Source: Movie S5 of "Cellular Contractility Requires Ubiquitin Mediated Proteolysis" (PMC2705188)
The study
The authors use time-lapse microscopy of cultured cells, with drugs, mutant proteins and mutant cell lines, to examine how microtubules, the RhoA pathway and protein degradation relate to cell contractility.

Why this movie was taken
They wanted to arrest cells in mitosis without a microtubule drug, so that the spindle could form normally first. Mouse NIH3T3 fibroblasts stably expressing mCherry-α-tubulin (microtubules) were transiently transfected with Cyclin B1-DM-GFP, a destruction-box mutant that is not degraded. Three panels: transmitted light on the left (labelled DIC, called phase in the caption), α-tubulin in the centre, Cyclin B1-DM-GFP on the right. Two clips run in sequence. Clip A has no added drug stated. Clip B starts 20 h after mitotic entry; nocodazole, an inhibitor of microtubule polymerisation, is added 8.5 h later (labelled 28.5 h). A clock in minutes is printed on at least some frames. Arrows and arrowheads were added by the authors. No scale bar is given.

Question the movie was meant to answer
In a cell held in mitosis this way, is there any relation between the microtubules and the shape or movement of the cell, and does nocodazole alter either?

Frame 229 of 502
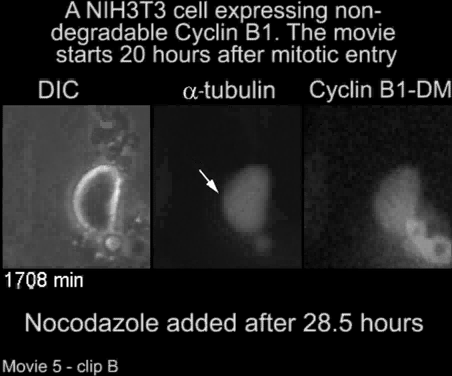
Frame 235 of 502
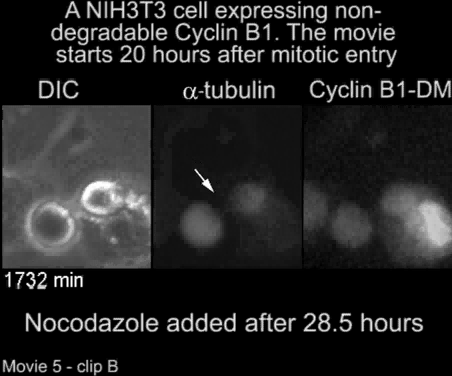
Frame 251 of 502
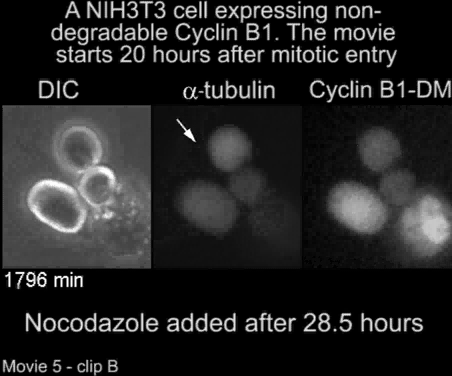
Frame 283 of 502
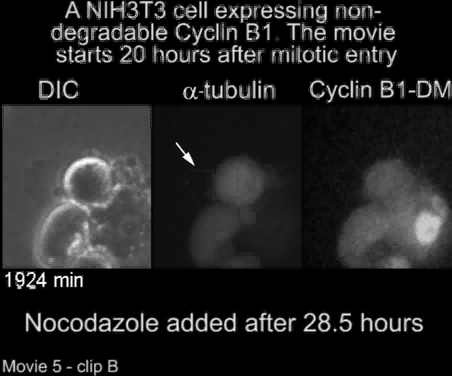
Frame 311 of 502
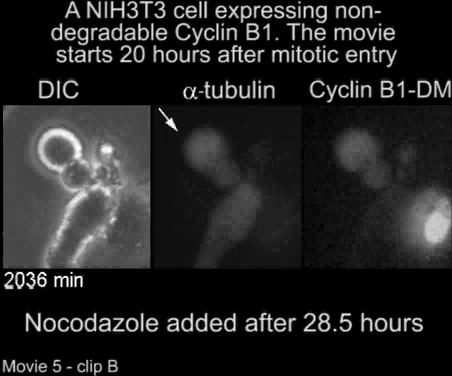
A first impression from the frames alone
After a quiet period with a fixed split of cytoplasm, one lobe empties into the other like two joined balloons. Seen: the sphere stretches into a smooth capsule (1844 min), rounds again, and loses its contents while the adjoining lobe grows; one large sphere remains clear at 1924 min. The notes find total tubulin nearly conserved. Inference: the lobes share a narrow neck that opens or crosses a pressure threshold, so a small tension difference drives runaway transfer. This is a mechanical instability that needs no local RhoA switch in either lobe. It could explain both the hour of calm after the first expulsion and the sudden later flow.

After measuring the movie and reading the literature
One cell lobe empties into its neighbour lobe
In one dividing mouse cell treated with a microtubule drug, a round lobe sat beside its sister lobe for over two hours and then, in about 20 minutes, emptied into it until one ball remained; what made it empty was not tested.

What could not be tested comes first: no myosin, RhoA, membrane or depth information exists for this cell, so the cause of the event is open. The finding rests on one event in one cell.

A mitotic NIH3T3 cell held by non-degradable cyclin B1 receives nocodazole at 1708 min. Within minutes it throws out a bud, and by about 1732 min a bright outer sphere is joined to a dimmer inner lobe. The common origin makes a connection likely, but the neck is not resolved.

The description holds. From 1800 to 1848 min the tubulin split is steady (96 +/- 2.5 against 41 +/- 2.8), although the outer lobe is already stretching. It becomes a capsule, longest at 1872 min, and is round by 1884 min with less volume. From 1900 to 1924 min its signal goes 77, 71, 62, 49, 34, 19, 0 while the inner lobe's rises from 46 to 90. Segmentation and disk medians agree in direction, and phase images show the outer lobe crumple and vanish. The summed signal holds to about 1912 min and then drops, 27% in all, so transfer is shown but conservation is not.

The joined-balloons explanation is only partly supported. Loss speeds up step by step, as a shrinking lobe with rising pressure would give. The start is not explained. Phase arc fits make the inner lobe the smaller one until about 1908-1912 min, so equal tension should have driven flow the other way. The ellipsoid fit instead makes the lobes similar in the calm and the inner one mostly larger from about 1852 min, with no fast flow for some 50 min. The methods disagree, but neither matches simple runaway as the trigger. A change in tension or in the neck probably came first. Local contraction of the outer lobe is a strong rival; the claim that no local RhoA switch is needed is untested.

Outer-lobe tubulin fell 40% while its outline fell 10%. That could be mixing before bulk flow, or thinning in depth.

Necked lobes occur in 4 of 4 other movies opened and lobes merge back in 2 of 4, one cell each, by eye; the hold-then-empty sequence was found in 0 of 4, coarsely sampled.

The paper reports hours of contraction for this movie; Figure 3 shows only clip A. Table 1 was not opened. Shape oscillation under excess polar contractility is known (Sedzinski 2011, as cited in PMC8490981). What is left as new is one timed example.

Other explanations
1. Active contraction of L's cortex (local RhoA/myosin) without instability: about 28%. For: the capsule shortens to a sphere within about 12 min; loss starts while L is not clearly the smaller lobe; the paper reports myosin and active RhoA in invaginations. Against: no label in this cell; outline smooth until 1916. The first reader's statement that no local RhoA switch is needed is untested.
2. Pure balloon instability with an always-open neck and equal constant tension (the first reader's strong form): about 10%. For: accelerating loss. Against: the calm, the persistent brightness difference, and the sizes at onset.
3. Overlap or rolling in depth: about 7%. For: widefield, no z; sum not conserved late. Against: crumpled remnant in phase, M's column brightness rising.
4. The rest, about 5%: bleaching or focus change as the main cause. Against: L falls while M rises in the same frames.
Separate question, about 50%: M looks dim because chromosomes or organelles exclude tubulin, or because M is flatter, rather than because the cytosol is unmixed. It undermines the shut-neck argument, not the transfer.

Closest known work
Nearest opened: PMC2705188 (in passages): same movie, reports contraction for many hours; lobe emptying not described in what was read.
PMC8490981 (opened at two passages): cites Sedzinski et al. 2011 for ring instability and cell-shape oscillation in HeLa cells without polar relaxation. Same idea of two contractile poles joined by a furrow; differs in being cytokinesis and oscillation. The Sedzinski paper itself was not opened; that it models cytoplasm exchange is from memory.
PMC8982894 (opened at passages): cortical contraction waves in mouse embryos; no lobe emptying.
PMC4275901 (abstract opening only): myosin-driven force fluctuations in suspended 3T3 cells.
Paluch 2005, Salbreux 2007 and Pletjushkina 2001 (shape oscillation) are recalled leads only.
Left as new: one timed example of a long steady split, then one-way emptying, in a cyclin-B1-arrested, nocodazole-treated cell.

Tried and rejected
Overlap in depth: rejected as the main account by phase collapse and reciprocal tubulin. Frame splice: frame differences at 1900-1924 are 2.8-5.4, below those around drug addition. Strict conservation: rejected (sum -27%). Discarded: segmentation of L at frames 243-246 and of M from 282, where masks leak into T. GFP used for direction only. Ring medians from phase are erratic; arc fits and the ellipsoid fit disagree on when M became the larger lobe, so my earlier statement that M was plainly the smaller lobe in the calm is narrowed to the arc fit. Weak step anti-correlation (-0.30).

